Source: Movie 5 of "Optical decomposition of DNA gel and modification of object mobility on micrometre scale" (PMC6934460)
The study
The authors make cell-free gels from synthetic DNA, with Y-shaped and linear DNA units joined by short sticky ends. The linear units carry a dark quencher (BBQ-650) that absorbs red light and releases the energy as heat. Free capping strands can occupy the sticky ends of the Y-shaped units. The authors test what patterned light does to the gel and to small objects in it.

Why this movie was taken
It compares polystyrene beads, 1.0 µm in diameter, placed in DNA gel with light (left, "Irradiation") and without it (right, "Non-irradiation"). The irradiation is a 660 nm laser shaped into a square pattern, 617.3 W/cm² in the matching figure; the movie itself does not print the intensity. Images are bright-field, with no fluorescent marker; the beads appear as dark spots. Samples were observed at room temperature. The printed clock runs from 0.0 to 210.0 s over 301 frames, about 0.7 s per frame (images were captured every 0.35 s). Scale bar 5.0 µm.

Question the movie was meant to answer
How do the positions of the beads behave over time with and without irradiation, and do the two conditions differ?

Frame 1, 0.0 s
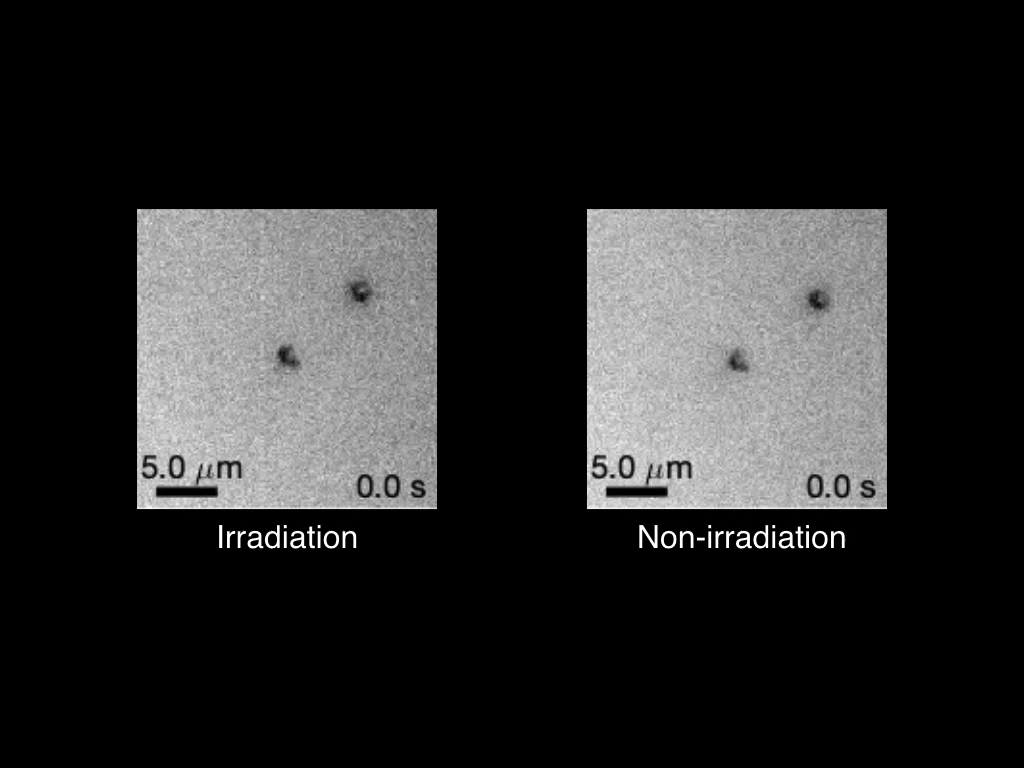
The gel is a cell-free network in which Y-shaped DNA units are joined to linear units by short sticky ends. Each junction is held by only a few base pairs, so it can open and re-form, and heat shifts that balance toward open. The BBQ-650 on the linear units turns absorbed 660 nm light into local heat. Free capping strands can then probably occupy exposed Y-unit ends and stop the network from re-linking, turning gel into fluid where the light falls.

The polystyrene beads are passive probes of this change. Thermal collisions push them constantly; a network with a mesh much finer than 1 µm should hold them elastically, so they only jiggle, while a fluidised one should let them wander. In plain water, a bead this size would diffuse roughly a micrometre in a second, so 210 s is ample to tell caging from free diffusion. Directed drift would instead suggest flow, thermophoresis or optical force.

At 0.0 s each condition holds two separate beads about 8 µm apart, in such similar arrangements that they may be the same pair. The unlabelled DNA gives no visible structure or boundary around them, so a single frame cannot show whether the gel is intact; only later bead movement can.

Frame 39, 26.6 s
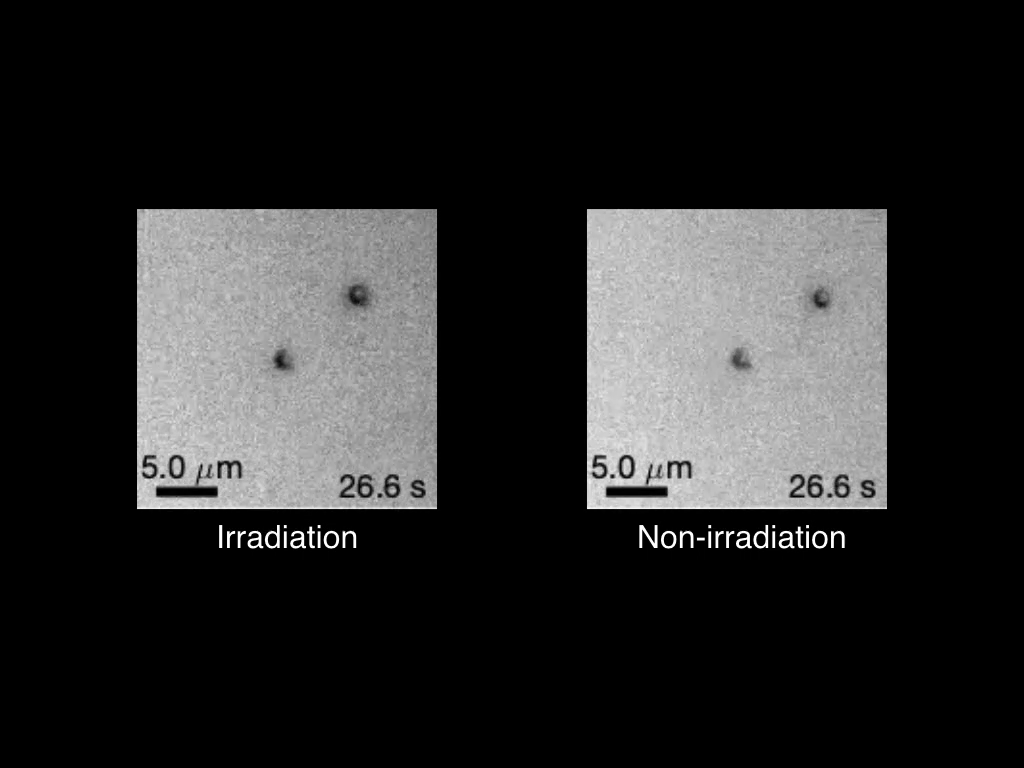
The gel is still holding its beads in both conditions. Over 26.6 s a 1 µm bead in plain water would typically wander several micrometres, but these move less than about half a micrometre, so the irradiated network has not become a water-like fluid. At most it has softened into something very viscous.

Both irradiated beads creep gradually in the same direction, by roughly 0.4–0.5 µm, while the non-irradiated pair shifts together by about 0.2–0.3 µm, mostly in the first 10 s, and then holds. Within each pair the spacing stays near 8 µm with little change. Independent diffusion would move the beads separately, so this shared motion probably reflects displacement of the surrounding gel or drift of the stage.

The slightly longer irradiated creep could be early yielding as heat loosens sticky-end junctions, or thermal expansion, but it is too small and too shared to show melting around the beads.

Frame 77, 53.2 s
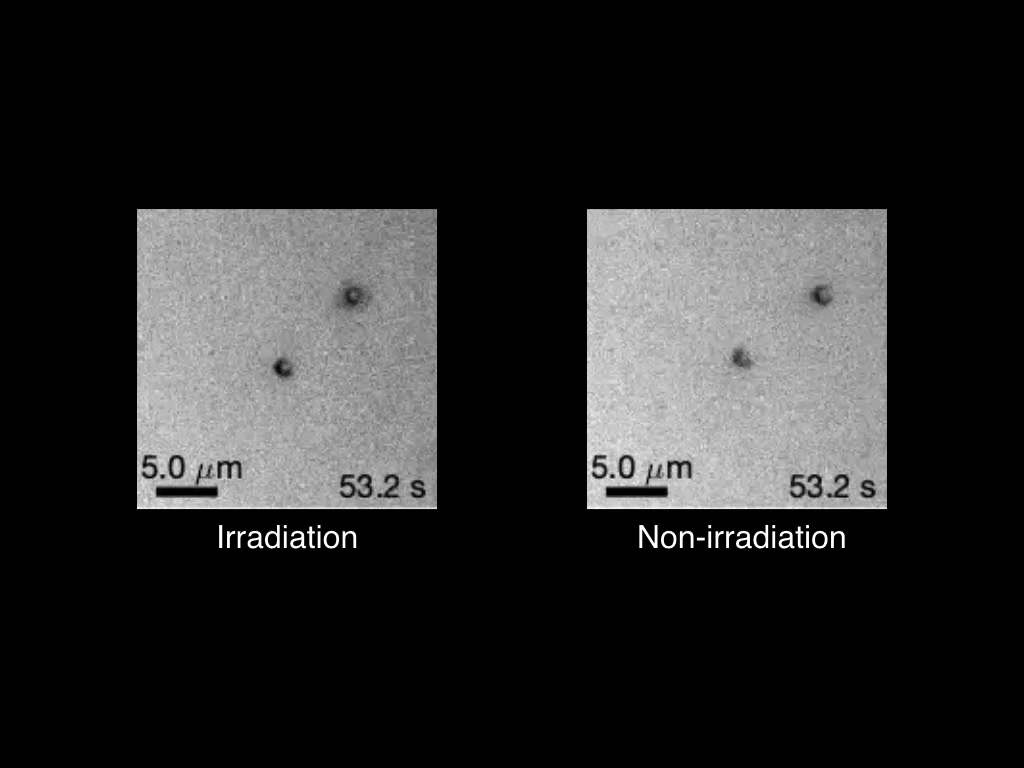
The irradiated gel is deforming slowly around its two beads, the first difference from the non-irradiated gel, but it still holds them. One bead drifts sideways by about 0.4 µm. The other creeps about 0.6 µm roughly at right angles to this, at a nearly steady 0.02 µm per second. Their spacing stays near 8 µm, but the line joining them turns by about 4–5°, so a uniform stage or gel shift cannot explain the motion. The non-irradiated pair shifts together by only about 0.1–0.3 µm, as expected of an intact network plus slight drift.

A smooth creep of this kind fits shear, rotation or thermal expansion of a heated but still connected gel better than beads wandering in a melt. The irradiated beads jostle from moment to moment no more than the non-irradiated ones, which puts any diffusion at least a hundredfold slower than in water. Heat from BBQ-650 is probably opening some sticky-end junctions, letting the mesh relax and creep, yet enough links remain to suppress thermal wandering. Melting and independent diffusion are not established.

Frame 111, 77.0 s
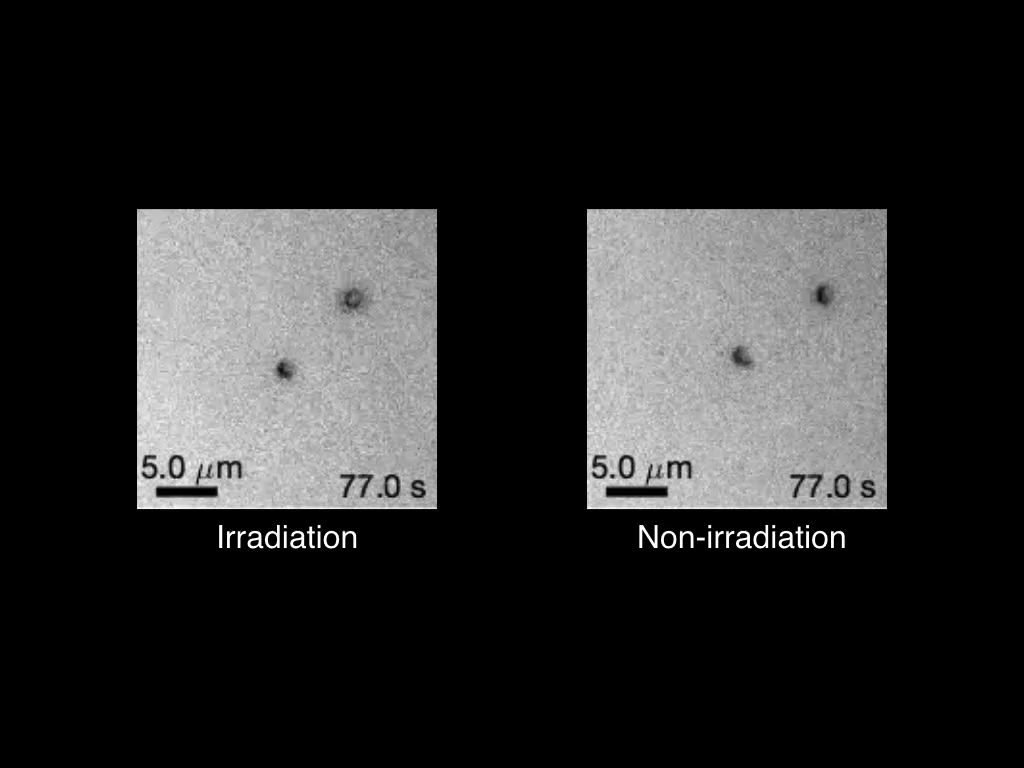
The irradiated gel has not fluidised: its beads remain confined, and the separate creep seen at 53.2 s fades. Over 23.8 s each makes a net shift of only about 0.2–0.3 µm, whereas free diffusion in water would typically carry it several micrometres. The lower bead continues its slow creep, reaching about 0.3–0.4 µm by 72–73 s, then partly comes back. The upper bead wavers sideways by a few tenths of a micrometre, close to its position error. Their spacing and orientation end almost unchanged.

The non-irradiated pair also shifts by about 0.15–0.25 µm in this time, partly through altered shading of one bead, so displacements this small do not separate heated from unheated gel. A brief deformation followed by renewed holding fits well. Many sticky-end junctions probably still connect the heated network, with any opening balanced by re-linking, though the DNA itself cannot be seen. The partial return could be elastic recoil of the gel or the first slight thermal jostling in a softer mesh.

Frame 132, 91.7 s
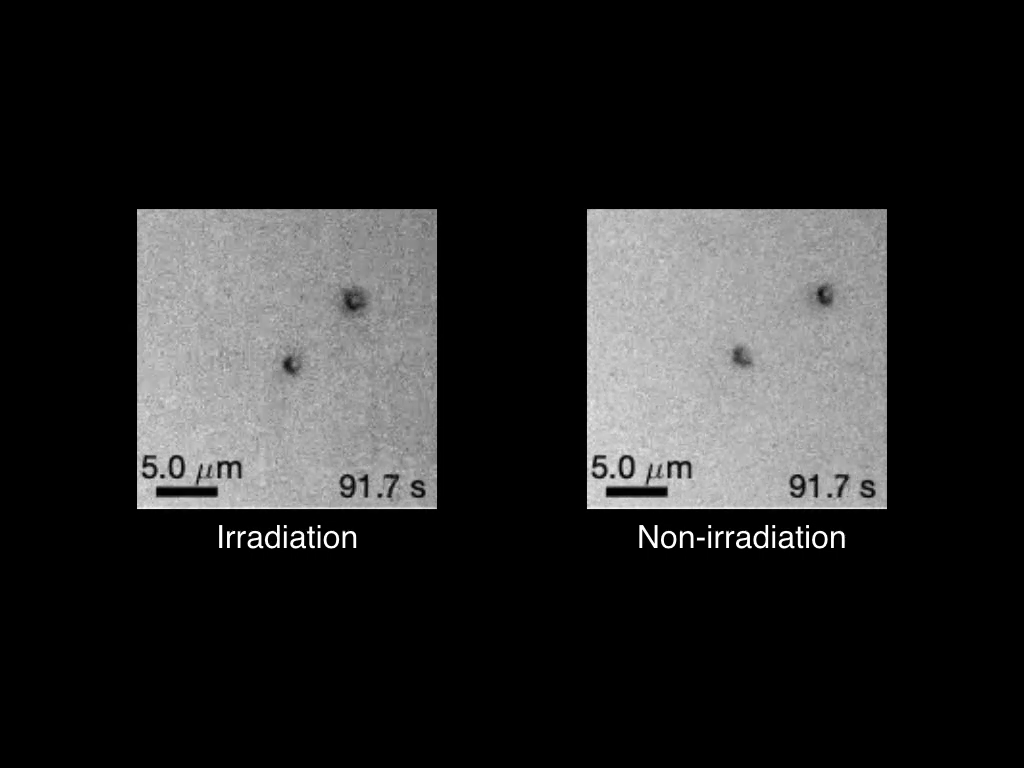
The heated gel is yielding unevenly around its beads, strengthening the case for local softening. The lower irradiated bead moves about 0.7 µm toward its neighbour, creeping until about 87 s and then covering over half the distance within 3 s. The upper bead wavers by roughly 0.4–0.5 µm and ends only 0.2 µm away. Their spacing falls from about 8.1 to 7.3 µm, which neither drift nor rigid rotation can produce. The non-irradiated pair stays within about 0.1–0.2 µm, as expected in an intact network.

Enough sticky-end junctions are probably opening at once for the mesh to give way in bursts, perhaps with capping strands slowing re-linking. The network still resists strongly, since a bead in water would typically wander about 5 µm in this time. Uneven contraction or heat-driven flow could also bring the beads together, and one approach cannot show attraction. The renewed holding I suggested at 77 s now looks like a pause.

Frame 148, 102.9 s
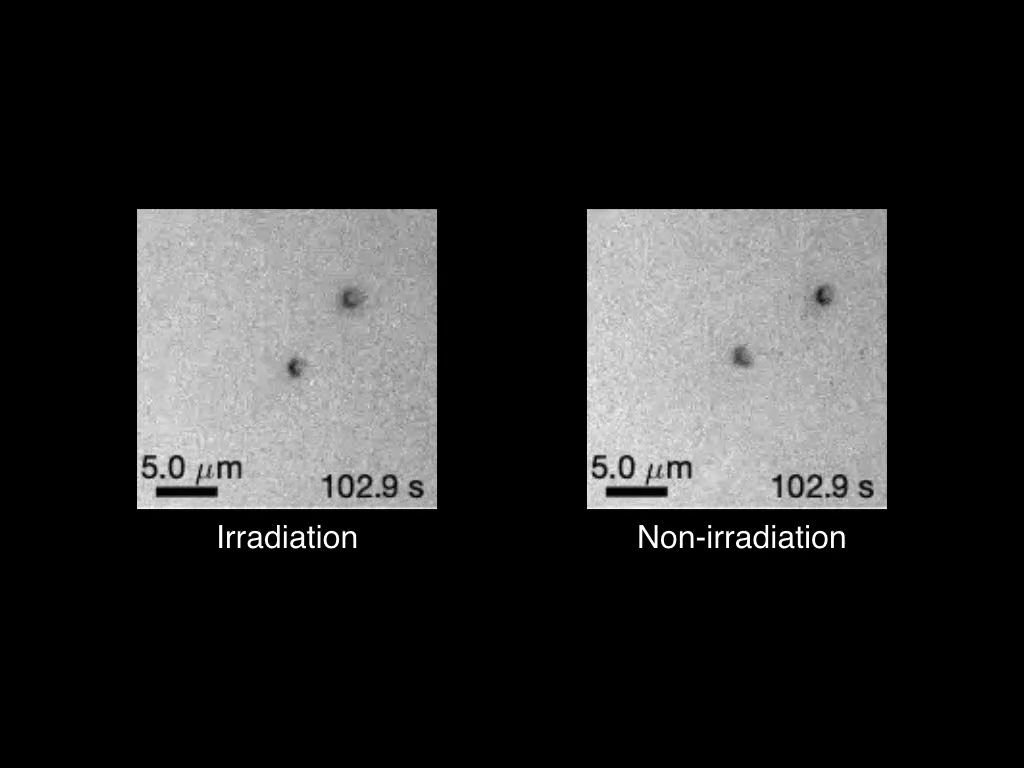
The heated gel still lets its beads shift independently but restrains them: over 11.2 s the lower irradiated bead moves about 0.4 µm and the upper about 0.3 µm, in roughly opposite directions, where water would allow about 4 µm. Their spacing dips to about 6.8 µm near 101 s and returns to about 7.2 µm as the upper bead reverses by some 0.4 µm within 2 s, while the line joining them turns by about 5°. This reversal weakens steady contraction or attraction as explanations for the earlier approach, though rotation of a connected gel remains possible.

The upper bead also blurs from about 97 s while its neighbour stays sharp, so it is probably moving along the optical axis too, rather than the focus drifting. The non-irradiated pair stays within about 0.1–0.2 µm. Sticky-end junctions are probably opening and re-forming around each heated bead, giving slow, jostled motion in a viscous network that may still recoil elastically.

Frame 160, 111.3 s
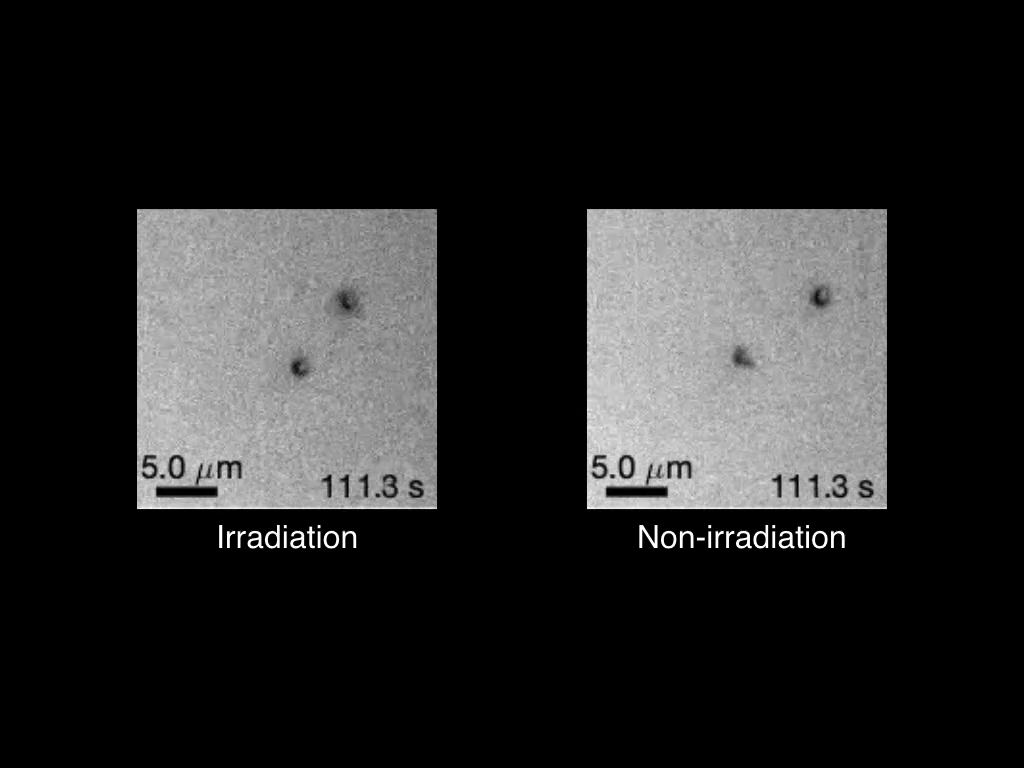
The heated gel continues to let its beads jostle without releasing them. Both end about 0.3–0.4 µm from where they started, whereas water would allow roughly 4 µm over 8.4 s. The lower irradiated bead twice shifts 0.3–0.4 µm toward the upper one and falls back, so their spacing fluctuates between about 6.6 and 7.3 µm and ends near 6.7 µm. Such back-and-forth motion fits thermal jostling in a soft, viscoelastic mesh better than steady attraction or contraction, though the net approach leaves a weak pull possible. The upper bead sharpens by about 104 s and blurs again at 111 s while its neighbour stays sharp, which supports separate movement along the optical axis.

One non-irradiated bead shifts by up to 0.3 µm, partly through a change in its shading, so single irradiated steps this small are near the position error. Many sticky-end junctions probably still connect the heated network at any instant, but they exchange fast enough to give a loose, shifting cage.

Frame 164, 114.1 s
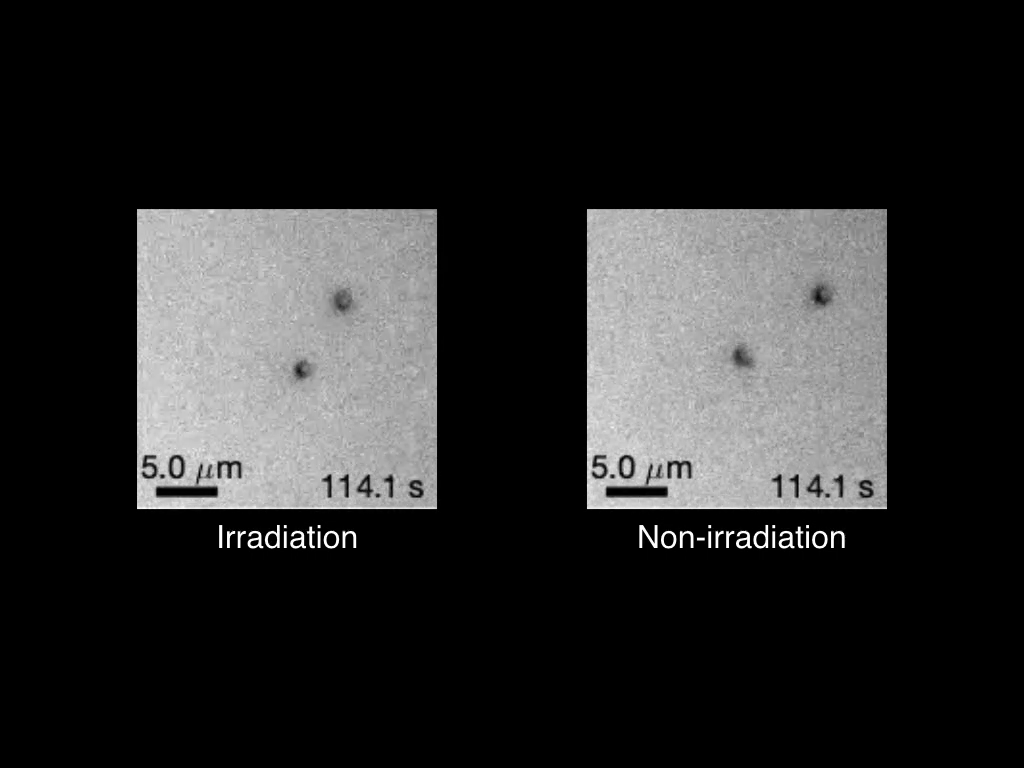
The heated gel still holds its beads in a loose cage, and this interval adds only a little more independent motion. The upper irradiated bead shifts sideways by about 0.3–0.4 µm, mostly by 112.7 s, and then stays put. The lower one barely moves until a slip of about 0.2 µm, close to the position error, near the end. Water would typically allow about 2 µm in 2.8 s. Their spacing stays near 6.7 µm while the line joining them turns by roughly 5°, so this interval gives no support to continuing attraction or contraction. Slow shear or rotation of a connected gel fits as well as separate jostling.

The upper bead sharpens, then pales at 114.1 s while its neighbour stays dark, consistent with movement along the optical axis through a yielding mesh. The non-irradiated beads stay within about 0.1 µm, as expected in an intact network. Sticky-end junctions probably keep opening and re-forming around the heated beads, letting them slip slightly while enough links persist to prevent free diffusion.

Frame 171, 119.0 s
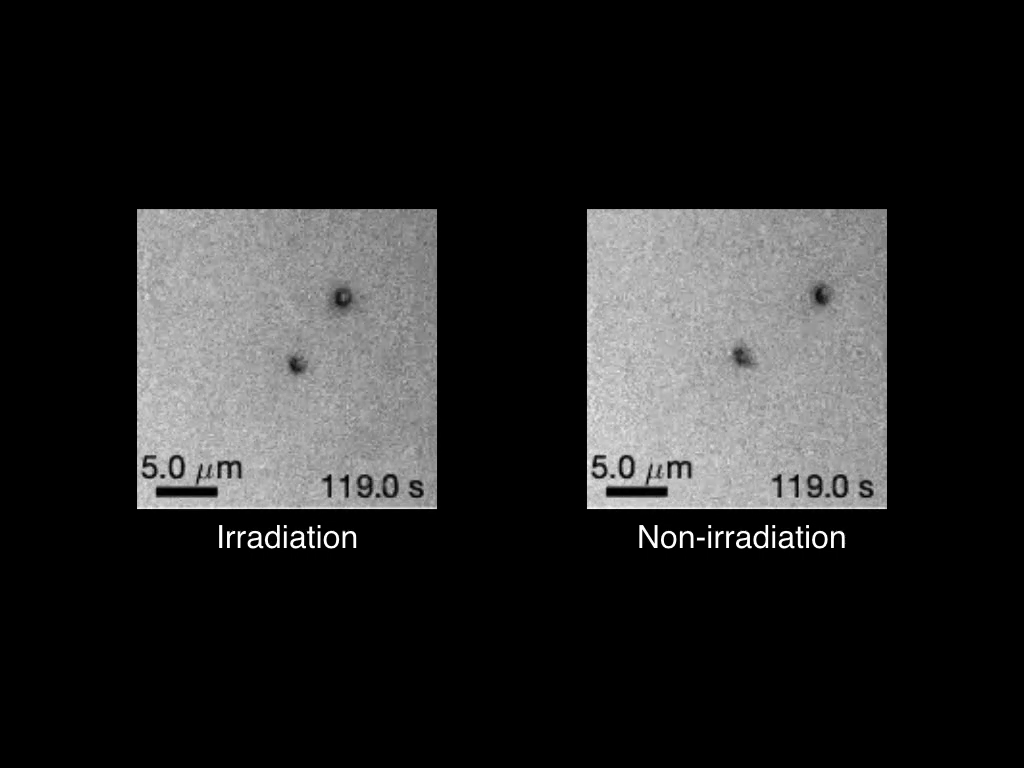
The heated gel keeps rearranging around each bead separately. The lower irradiated bead first dips by about 0.3 µm, then moves sideways and upward in steps of 0.3–0.4 µm with a pause near 118 s, ending about 0.5–0.6 µm from its start. The upper one wavers by 0.3–0.4 µm and largely returns, for a net shift of about 0.2–0.3 µm. Water would allow roughly 3 µm in 4.9 s. Their spacing swings between about 6.6 and 7.1 µm without net approach, so rigid rotation of a connected gel, which I offered at 114.1 s, cannot be the whole explanation.

The upper bead pales, then settles into a sharp ring with a bright centre while its neighbour stays compact, consistent with continued movement along the optical axis, although this adds error to its position. The non-irradiated beads stay within about 0.1 µm and about 8 µm apart. Sticky-end junctions in the heated mesh probably break and re-form fast enough to let each bead slip locally, while remaining links, or a very viscous fluid, still slow it.

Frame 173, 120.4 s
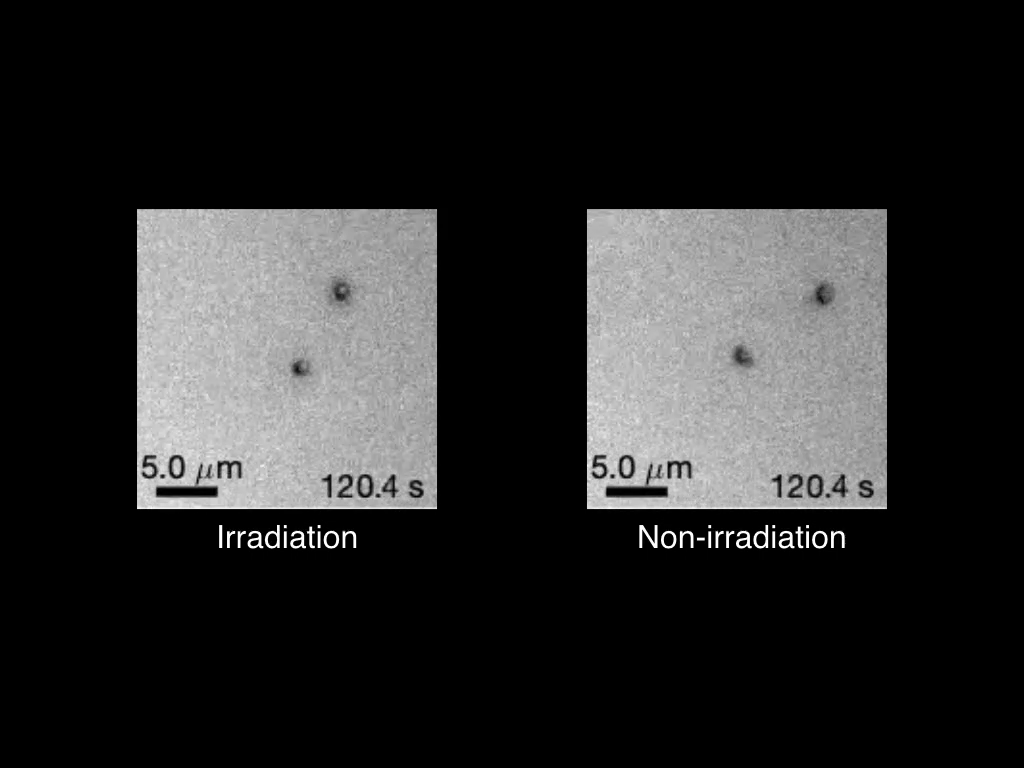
The heated gel gives way abruptly around the upper irradiated bead, which jumps about 0.6–0.7 µm away from its neighbour within 0.7 s, then falls back by about 0.2 µm. The lower bead slips about 0.3–0.4 µm in roughly the opposite direction, mostly in the same first step. Their spacing opens from about 6.7 to 7.2 µm, peaking near 7.4 µm, which undoes part of the earlier approach and further weakens steady attraction or contraction.

Water would typically allow about 1.1 µm in 0.7 s, so this one step is within about twofold of free diffusion. My hundredfold slowing at 53.2 s therefore does not describe motion now: the bead probably has loose, fluid-like space for brief moves while surviving sticky-end links limit longer travel, though one step cannot prove this. The non-irradiated beads shift by at most 0.1–0.3 µm, the larger value partly from altered shading, as expected of caged beads.

